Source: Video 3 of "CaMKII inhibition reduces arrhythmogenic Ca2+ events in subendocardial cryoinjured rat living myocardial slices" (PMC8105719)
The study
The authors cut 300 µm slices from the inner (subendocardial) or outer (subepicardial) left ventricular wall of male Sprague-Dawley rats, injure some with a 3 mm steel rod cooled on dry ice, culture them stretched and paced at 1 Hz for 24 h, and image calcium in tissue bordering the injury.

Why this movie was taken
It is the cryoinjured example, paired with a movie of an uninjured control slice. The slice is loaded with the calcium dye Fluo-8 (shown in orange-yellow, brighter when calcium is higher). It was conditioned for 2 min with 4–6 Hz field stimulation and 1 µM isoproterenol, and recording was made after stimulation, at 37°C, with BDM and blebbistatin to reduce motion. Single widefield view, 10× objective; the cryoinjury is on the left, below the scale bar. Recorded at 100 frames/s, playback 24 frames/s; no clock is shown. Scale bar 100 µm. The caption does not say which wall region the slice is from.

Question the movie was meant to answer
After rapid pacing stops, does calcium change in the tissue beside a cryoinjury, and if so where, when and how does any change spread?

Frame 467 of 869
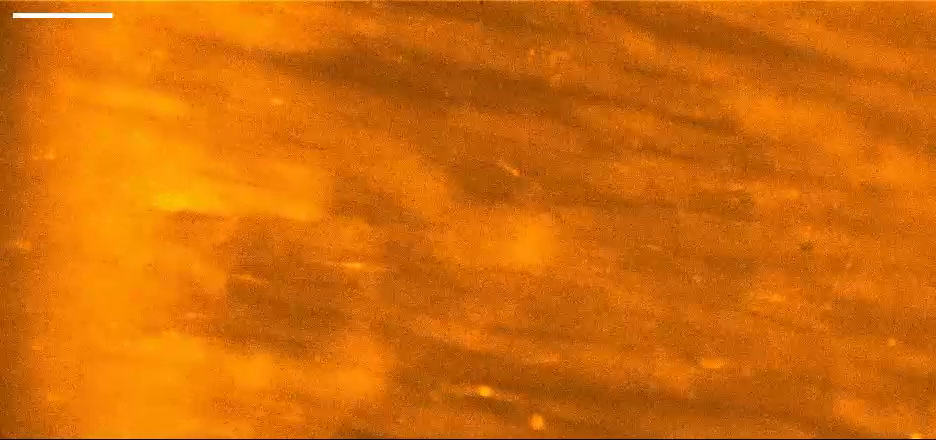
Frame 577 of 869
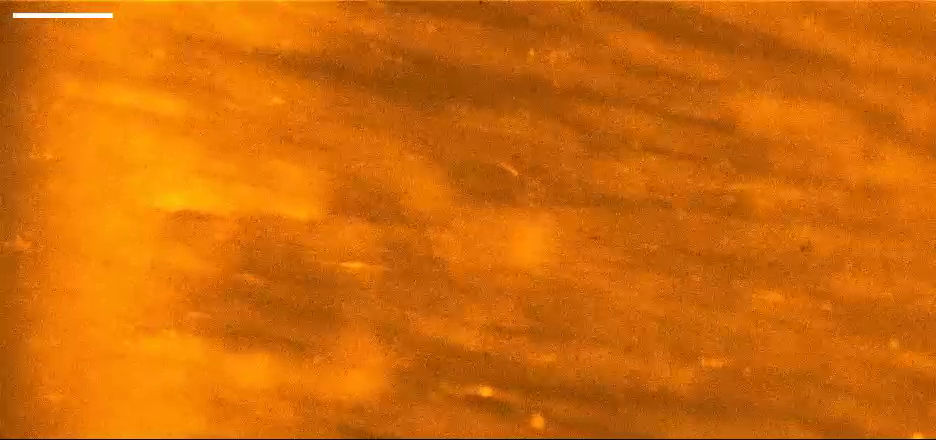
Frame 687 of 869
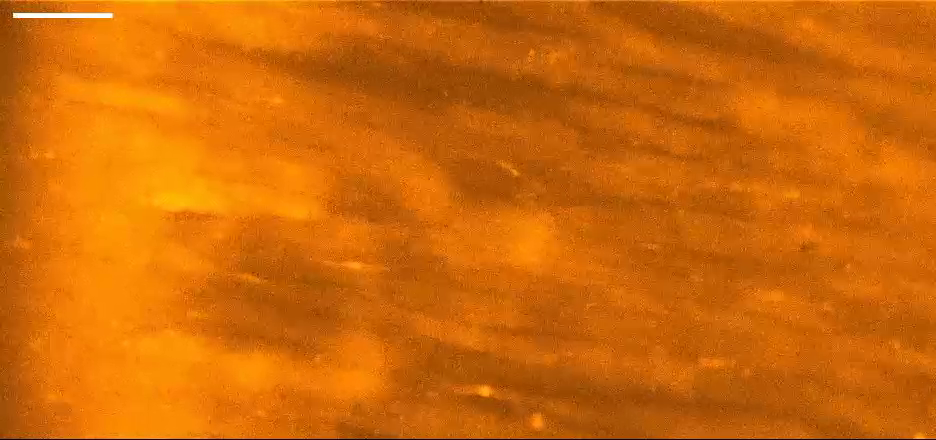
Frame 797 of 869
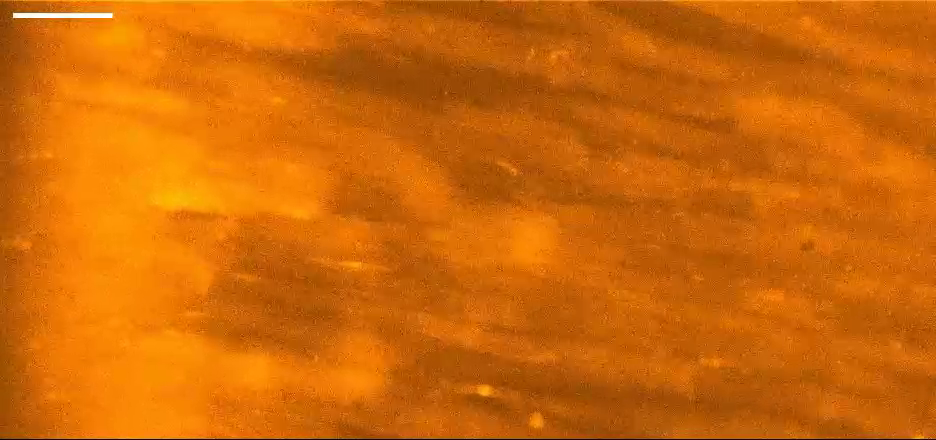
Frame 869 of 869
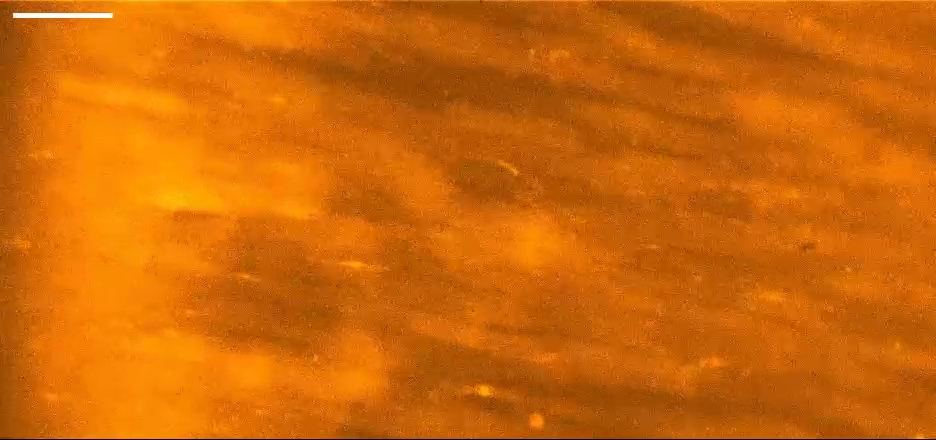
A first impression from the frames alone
Waves in the dim cell seem to emerge from the border band and may cross from a border cell into a less affected neighbour. Seen: before the later waves, the band's inner edge brightens up to a sharp, partly oblique boundary (frames 467, 472, 794, 797). A compact patch then leaves that boundary and runs into the dim track (frames 497, 819, 844). Notes measure about 170 µm from start to a fixed stop. Known: rat ventricular myocytes are usually about 100-150 µm long, and waves seldom cross gap junctions between healthy cells, although they can cross near damage. Inference: the start may lie in a bright border cell, with release passing one junction and failing at the next. That would give the border zone a directed route for release into the muscle. Alternatively, this is one long cell whose near end is hidden by border glow.

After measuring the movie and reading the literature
Border calcium waves stay on one muscle track
Beside a frozen injury, five calcium waves ran along the same 180 µm strip of heart muscle; in none of the five could a wave be detected arriving from the bright border band, though a handover from a cell hidden under the band's glow cannot be ruled out without a membrane stain.

What cannot be tested comes first: this movie has no membrane or junction label, so whether the strip is one cell or several is inferred.

After pacing stops, a dim strip beside the bright border band fires five waves. Five of five occupy the same stretch, x≈162 to 338, about 180 µm by the movie's bar. The patch is 18-20 px wide and post-pacing drift is under 1 px. The waves are real.

The reader saw the band edge brighten before the wave. At frames 467 and 797 that brightening is the wavefront itself, already about 50-60 px into its run and crossing the foot of the glow. Four of five waves start 9-12 px from the injury-side limit, on the shoulder of the glow. One, the first, starts at x=220, spreads both ways and reaches the same left limit.

Does anything arrive from the band? No front was detected in five of five (z -0.7 to 1.0; synthetic quarter-size waves score 8-10). This is optimistic, because the synthetic waves were added after compression and the band is poorly rendered. Waves from other tracks are nevertheless visible inside it. Waves 2-5 show no delay across x=180-250, four of four.

Starting at a track end is not special to the border. On 13 hand-picked tracks, 11 of 22 complete waves start within 20 px of an end near the band, against 18 of 26 elsewhere (two of those 26 are fragments). In the uninjured control it is 8 of 13.

Evidence against my reading: four of five starts sit exactly where a handover would appear. In wave 1 the segment x=164-200 rises almost together, a speed change near x=200, and it is dimmer than the rest. In wave 2 the start patch lingers about 16 frames. And 180 µm is long for a rat myocyte; other runs reach 229-293 px. One such track looked broken at x≈440, but the front passes there without delay in four of five waves. If a junction lay near x=200, wave 1 crossed it backwards, so the route would not be directed.

The source paper reports longitudinal waves near cryoinjury, maps foci to the injury outline, gives distances near 98 µm, and concludes release is intracellular. It does not describe this track. Injury-to-neighbour calcium spread is shown in cultured cardiomyocytes; wave synchronisation is shown in trabeculae.

Verdict for this one track: repetitive waves confined to one strip, about 0.7. Border-to-muscle transfer is not supported. Why the injury-side end ignites is untested.

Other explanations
(1) A border cell starts the wave and it crosses one junction: about 0.12. For: 4 of 5 starts under the glow, excess length, wave 1's near-synchronous x=164-200 segment. Against: 0 of 5 upstream fronts, 0 of 4 delays. A junction near x=200 would have been crossed backwards by wave 1, so not one-way.

(2) Several cells end to end, waves passing either way, nothing border-specific: about 0.13. For: other runs of 293 px (near the band) and 229-233 px (x≈387-615). An apparent break at x≈440 in track B proved to be a threshold break: in 4 of 5 waves the front passes with -1.0 to +0.2 frames delay, while the fifth (first wave) fits poorly at -3.3. Seamless passage fits one long cell, a free junction, or overlapping cells equally.

(3) Scale error. By eye, Fig. 3A's bar gives about 500 µm field height and the movie bar 440 µm. A plain 10× objective with 6.5 µm camera pixels (general knowledge) would give about 333 µm, making the run about 136 µm. Unresolved; compatible with the main explanation.

(4) Display, drift or codec artefact creating the waves: rejected; 5 of 5 smooth repeats on one path.

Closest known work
PMC8105719 (source, opened): nearest. Same movie; longitudinal spontaneous waves near cryoinjury, judged intracellular. Left over: the fixed 180 µm path with 4 of 5 starts at its injury-side end, and runs longer than the stated <100 µm. Neither shows crossing.

PMC6062622 (opened at passages): rat trabeculae, confocal; waves in individual myocytes synchronise, gap-junction calcium suggested to help. Differs: no injury band, no serial handover.

PMC7771078 (opened at passages): killing one cultured embryonic rat cardiomyocyte sends calcium sequentially into neighbours, Cx43 at contacts. Differs: acute, slow, sustained, culture.

PMC7758443 (opened at passages): model paper citing waves in damaged cardiac muscle; the originals were not opened. PMC8148029 and PMC2967435 could not be opened.

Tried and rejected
Front in the band by matched filter: 0 of 5. Delay at the band edge: 0 of 4; fits at x=164-180 are unreliable because ignition spans about 15 px. Edge brightening before the wave: it is the front. End starts enriched near the band: no, 11 of 22 versus 18 of 26. Serial handover at x≈440 in track B: no delay in 4 of 5, threshold break. My earlier wording that end starts are 'common' is now counted: 29 of 48 here, 8 of 13 in control, on hand-picked lines with a 20 px rule. Absolute speed not committed: pacing repeats every 7.7 file frames here and 12.4 in control, possibly aliased.

